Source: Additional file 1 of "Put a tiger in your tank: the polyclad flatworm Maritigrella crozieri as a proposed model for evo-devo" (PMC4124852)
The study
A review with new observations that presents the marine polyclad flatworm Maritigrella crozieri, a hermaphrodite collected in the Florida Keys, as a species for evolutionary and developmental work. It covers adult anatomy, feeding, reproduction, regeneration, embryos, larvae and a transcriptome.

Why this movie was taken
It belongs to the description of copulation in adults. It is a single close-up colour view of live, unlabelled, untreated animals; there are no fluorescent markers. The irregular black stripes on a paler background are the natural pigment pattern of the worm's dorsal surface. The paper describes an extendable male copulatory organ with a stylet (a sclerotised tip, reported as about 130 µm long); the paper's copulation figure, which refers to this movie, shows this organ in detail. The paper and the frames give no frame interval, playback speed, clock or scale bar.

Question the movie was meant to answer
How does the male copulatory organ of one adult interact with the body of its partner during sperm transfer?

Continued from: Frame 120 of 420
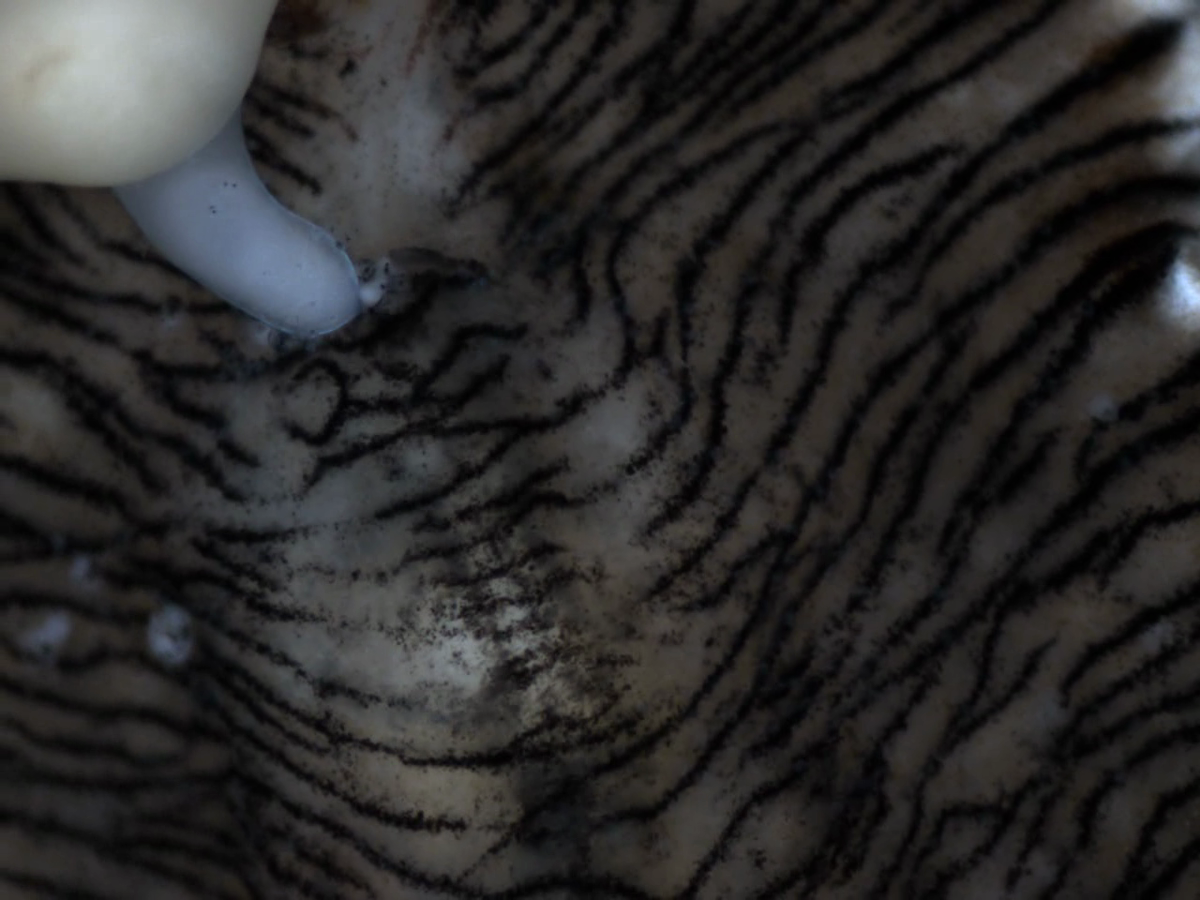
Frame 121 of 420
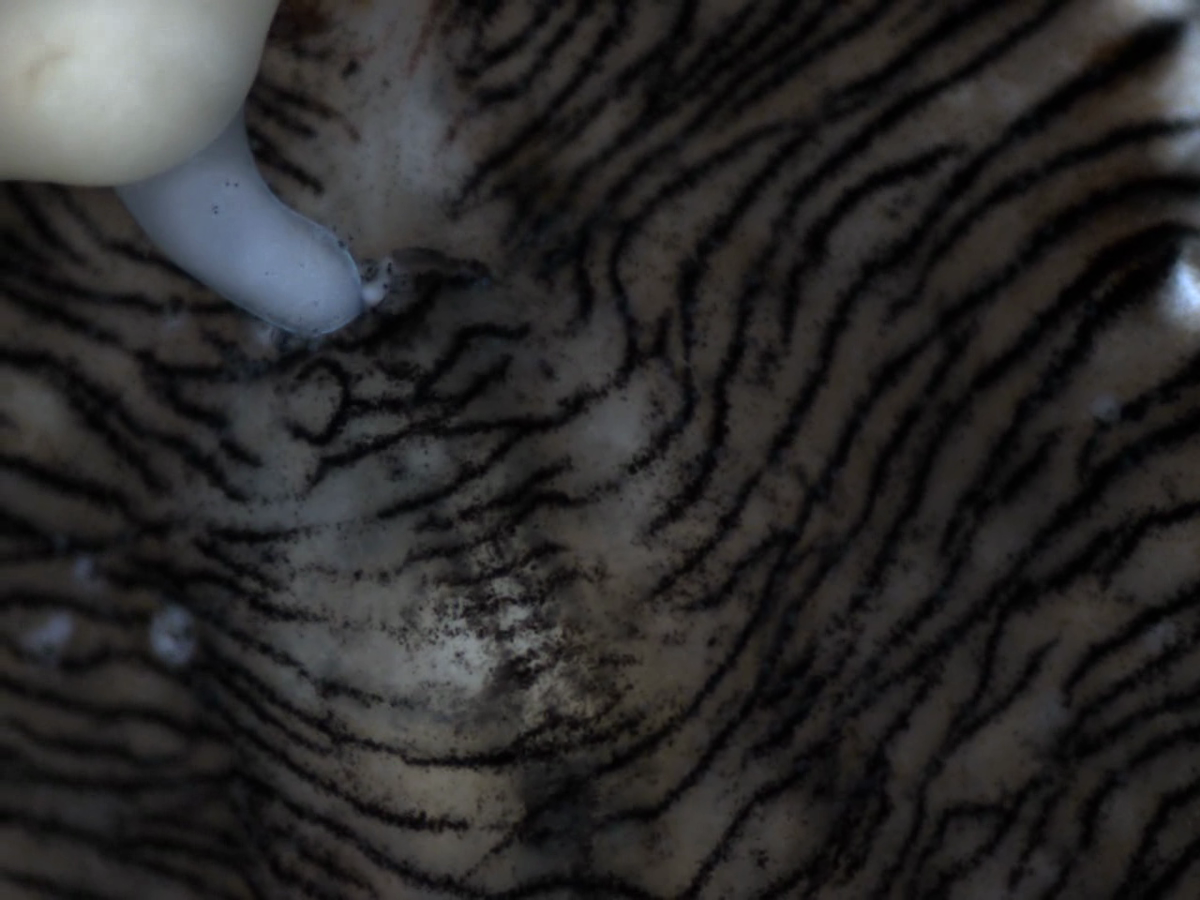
The male organ did not visibly act over this single-frame step. Its shaft, the clump at its tip, the looped stripes and the pale spots far across the partner's back all shift together by a tiny amount, so the pair or the view drifted while the organ kept its bend and its hold. The base neither advances nor withdraws, no constriction travels along the shaft, and the partner's body wall does not dimple or contract.

The uneven clear rim and its dark grains keep their places on the shaft, so they are real surface features that move with the organ, still best explained as a probable mucus coat. The smooth, rounded droplet in the clump also stays against the blunt tip without swelling or spreading. It could be secretion or sperm-bearing fluid, but nothing is seen leaving the organ. So brief a step cannot exclude slow or hidden transfer.

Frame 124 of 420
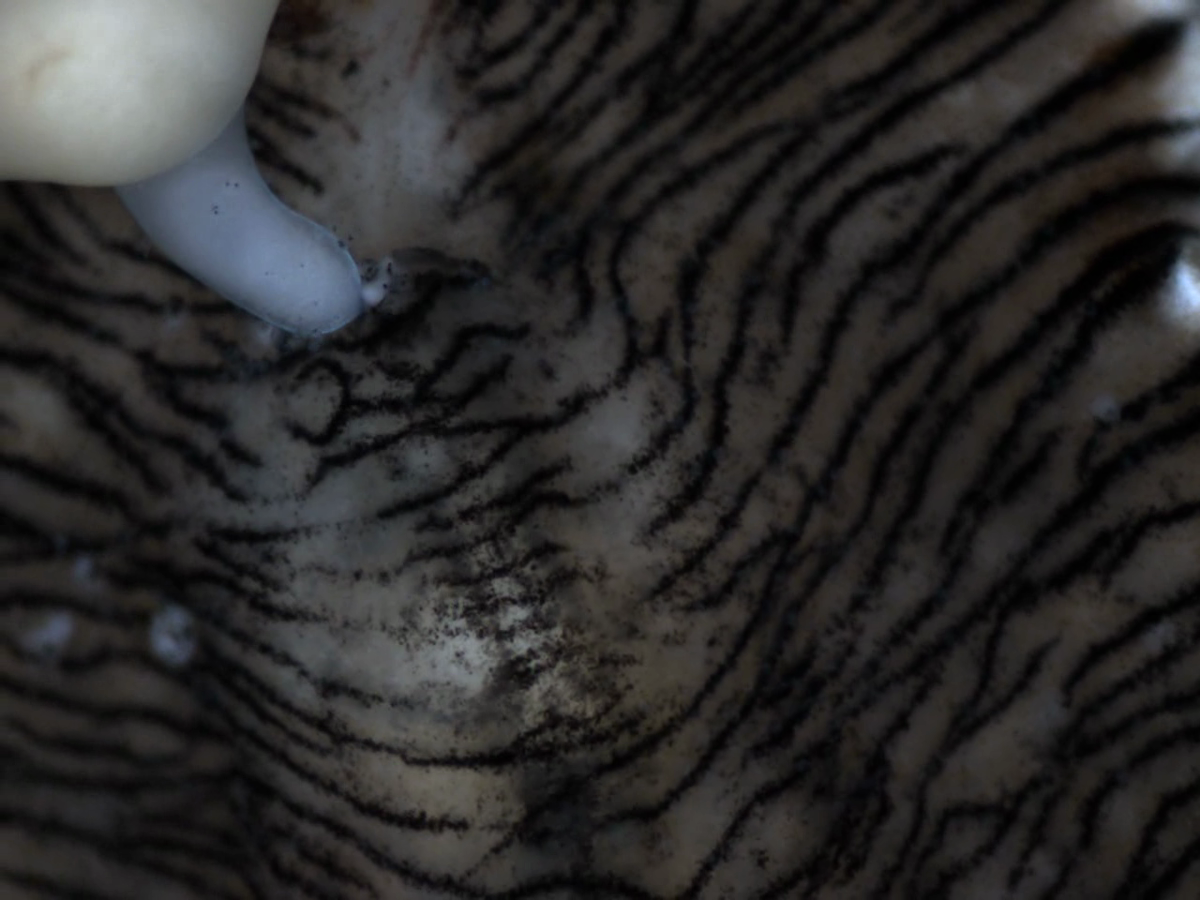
The male organ cannot be judged over these three frames, because they repeat the same view apart from slight sharpening; no conclusion about holding, pumping or skin response can be drawn from their sameness. What the view does show is the loaded posture: a bowed shaft between the swollen base and the partner's skin, with the blunt tip beside the droplet and just above the looped stripes.

The dark grains lie along the clear rim on the outer, convex end of the shaft. If they sit in a mucus coat, as I suspect, they could later serve as markers of whether that coat is sheared or carried toward the tip. Nothing here reports fluid moving inside the opaque core or through a stylet hidden beneath the tip, so sustained muscle tone with hidden transfer and simple resting contact both remain possible.

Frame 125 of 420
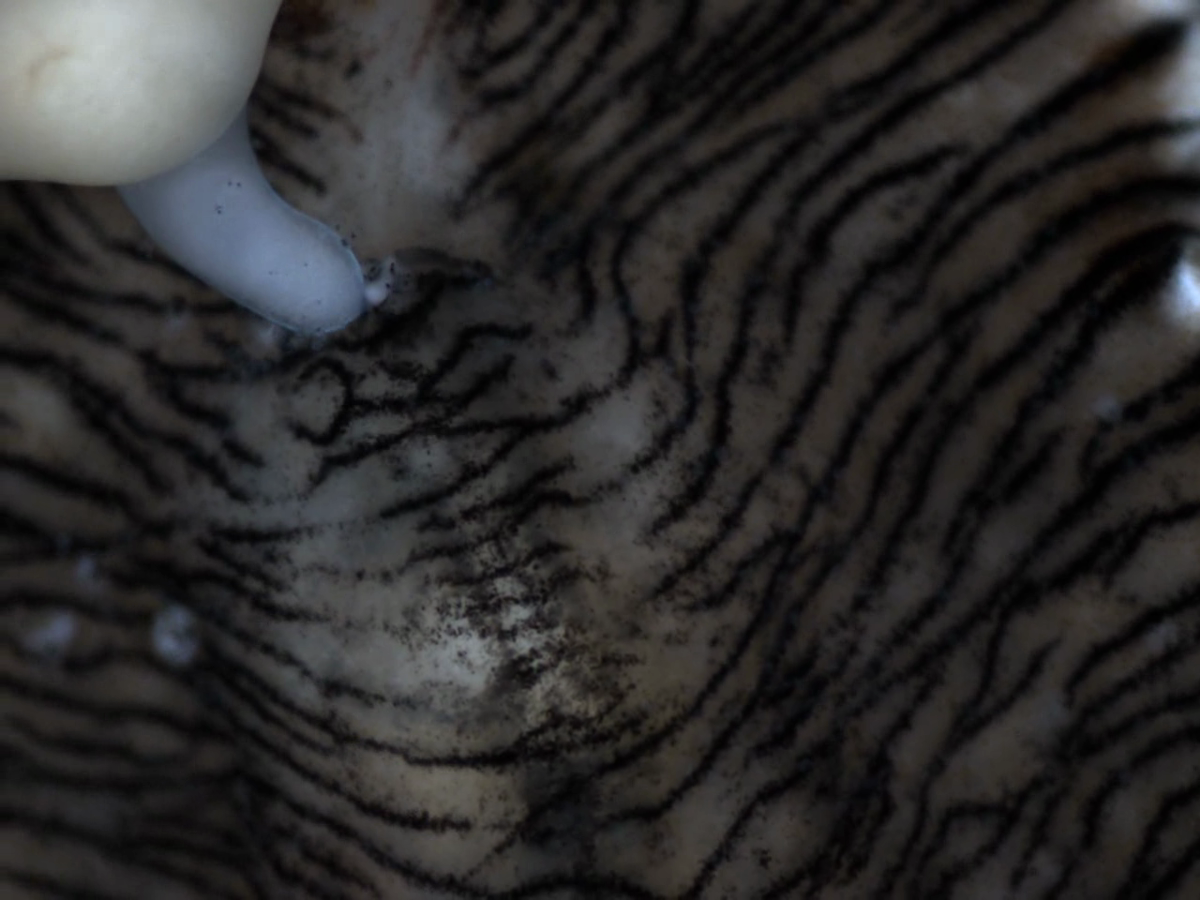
The male organ made no detectable movement of its own over this single-frame step, and the hold goes on. Its shaft, the droplet at its blunt tip, the looped stripes and pale spots far across the partner's back all shift together very slightly, so the pair or the view drifted. The bend and the length of shaft left uncovered by the base are unchanged, and the partner's body wall neither dimples nor contracts.

The droplet stays pressed against the tip and keeps its place relative to the partner's stripes as everything drifts. It could therefore be stuck to the organ, the skin or both, and only a later withdrawal or stroke would show which. It neither swells nor spreads, so there is still no visible release, though hidden transfer cannot be excluded over so short a step.

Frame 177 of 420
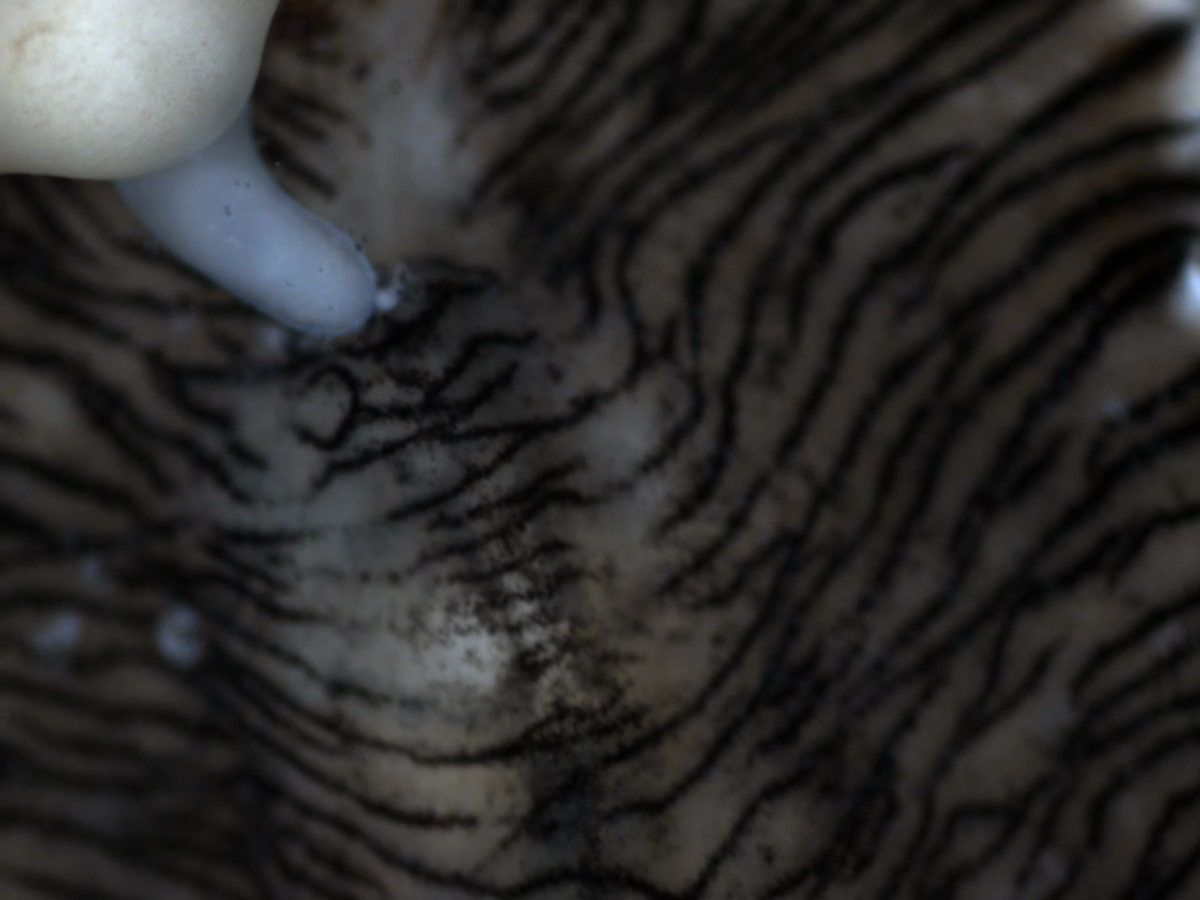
The donor begins to ease off. Over this interval the swollen base draws back gradually, uncovering a little more shaft, while the blunt tip stays against the droplet. Specks along the shaft spread slightly apart, so the bowed tube is lengthening or straightening between a receding base and a tip still held at the skin. Relaxing the earlier push would unload a fluid-filled shaft in this way; a small rise in internal pressure could also straighten it.

The partner's body wall moves too. The clump and looped stripes next to the tip shift away from the donor's base, whereas the roughened patch farther along shifts the opposite way, so the skin between them shortens by about 3%. Skin far across the back stays put, so this is not view drift. The partner is probably contracting that strip, or its back is rising or falling there, while the easing organ lets the skin at the contact spring back. It is too slight to call a flinch.

The droplet stays between the blunt tip and the clump without growing, so the tip has not broken free. The finer grain on the base and the fading rim follow focus. No sperm release is visible.

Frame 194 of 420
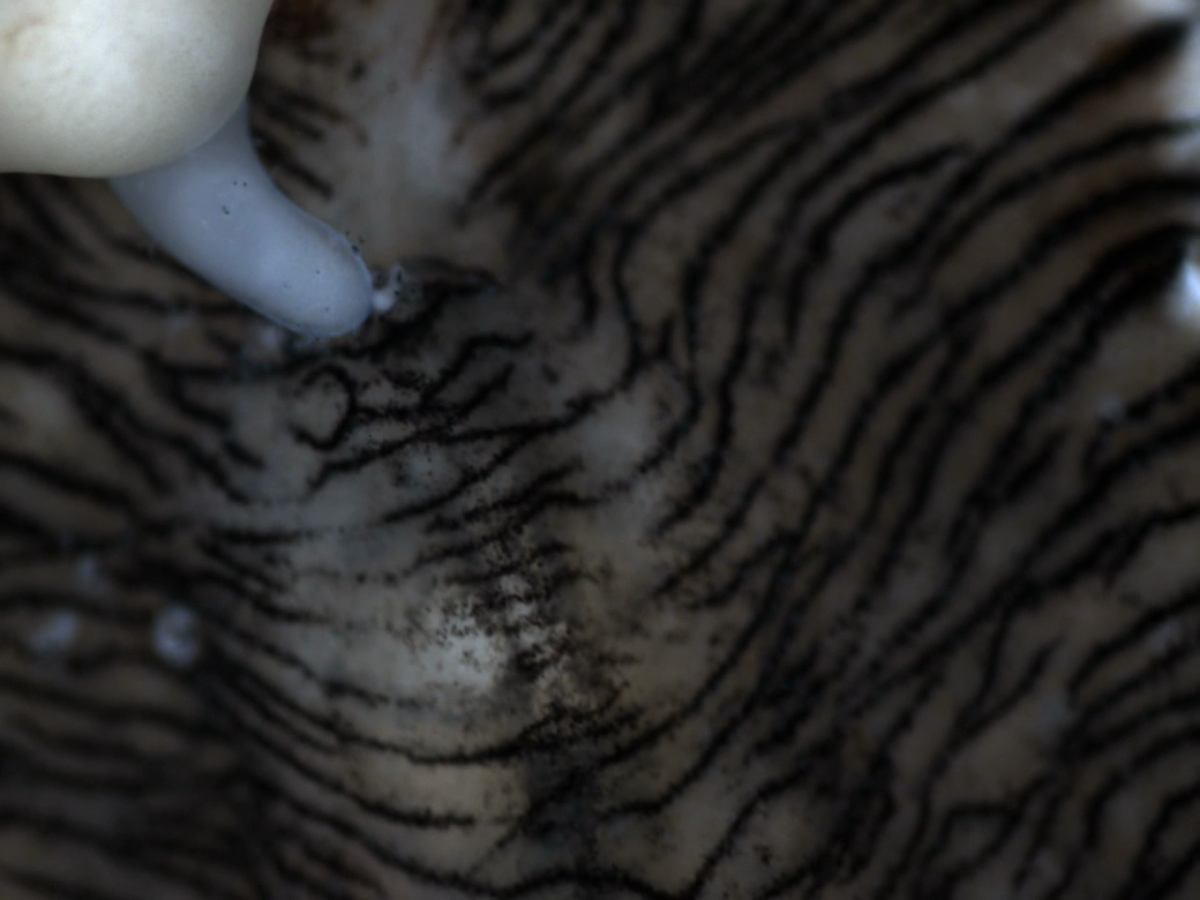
The male organ holds in the slightly eased posture it has reached. The base stays where its retreat left it and does not push forward again, the tip keeps its contact with the droplet, and the shaft remains bowed, though less than at the height of the push. Most of what moves is shared by the partner's pale spots far across the back, so the pair or the view is drifting. The easing has therefore not turned into release, but neither has it been undone, which fits partly relaxed muscle tone with the tip still held by pressure, mucus or a hidden stylet.

The clear rim and its dark grains return in their earlier places as focus improves, which supports the view that the probable mucus coat was never lost. The droplet still bridges the blunt tip and the grainy clump without visible growth. The partner's skin beside the contact keeps creeping slightly away from the donor's base, as if still springing back, with no pit or flinch. Nothing visibly passes along the shaft, so hidden transfer and resting contact both remain possible.

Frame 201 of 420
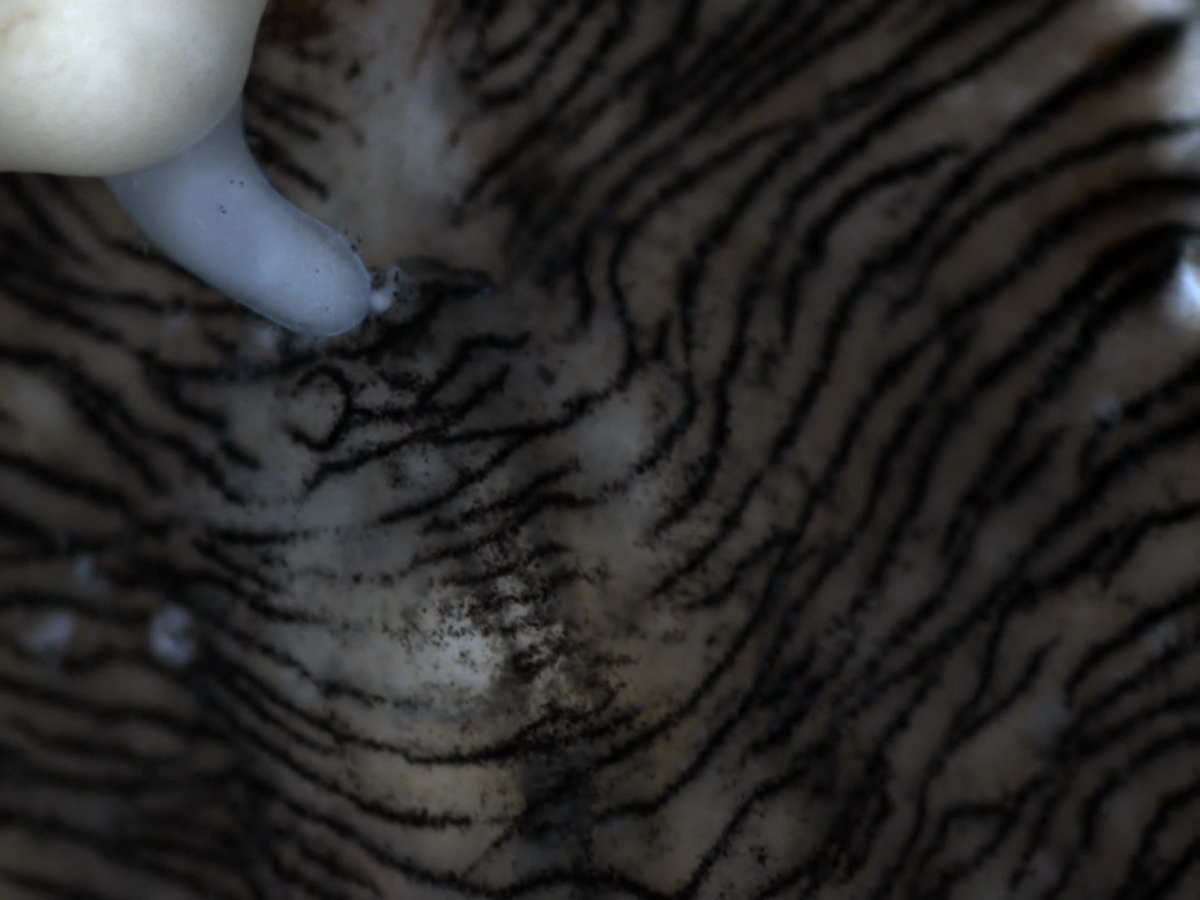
The male organ is still holding its contact, with no stroke, advance or withdrawal. Its base, shaft, blunt tip and the partner's pale spots shift together by a tiny amount, the droplet keeps its place at the tip, and the bend persists, so the small easing at the base has not resumed. Sustained muscle tone and a passively stuck tip both still fit.

The focus now favours the partner's skin, and many stripes resolve into rows of fine dark granules. The roughened patch contains similar granules, only scattered, so it is probably the partner's own pigment spread or disrupted rather than dark material left by the organ. Stretching, abrasion or an older injury could do this, and so could natural variation in the pattern.

Even with the skin clearer, no puncture, local dimple or contraction appears around the tip, though the tip hides the skin directly beneath it. Sperm transfer remains unseen.

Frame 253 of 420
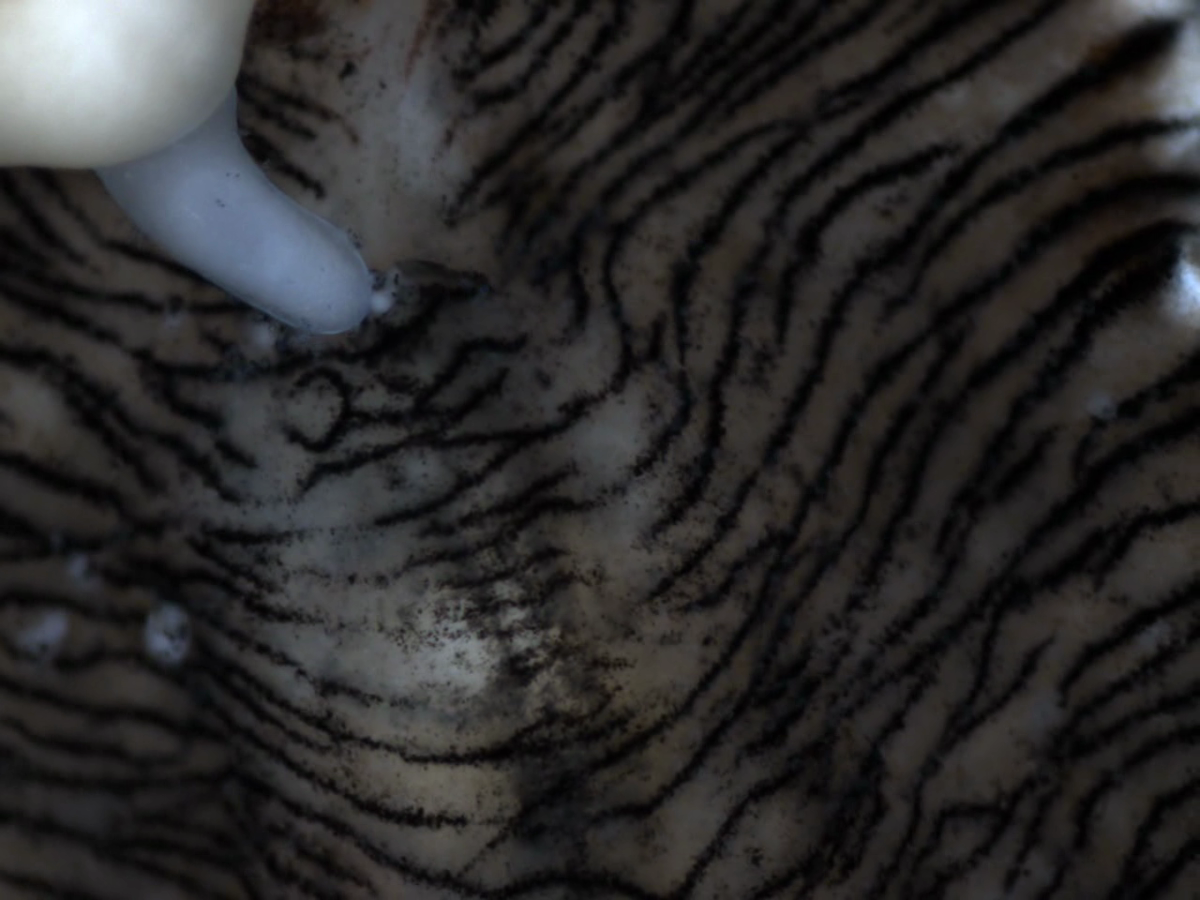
The donor keeps unloading the male organ, slowly and through the whole interval rather than in one late step. The base recedes a little further, and specks along the shaft spread apart by several per cent, so the bowed shaft is straightening or being drawn out. Foreshortening may contribute if the shaft is also changing its tilt. As it straightens, its blunt end pushes slowly toward the droplet.

The partner's skin yields to this. The droplet, the grainy clump and the dark stripe beside it are displaced in the same direction as the tip, the looped stripes less so, and skin far across the back hardly at all. A shift that fades with distance from the tip is what a soft body wall would show when pushed or dragged at one point, so the contact carries real force. Mucus adhesion, simple pressing or a hidden stylet could transmit it, and the partner's own muscles may add to the broader movement.

The droplet moves with the clump rather than apart from it, and it does not grow. No puncture or release appears, so sperm transfer is still unseen.

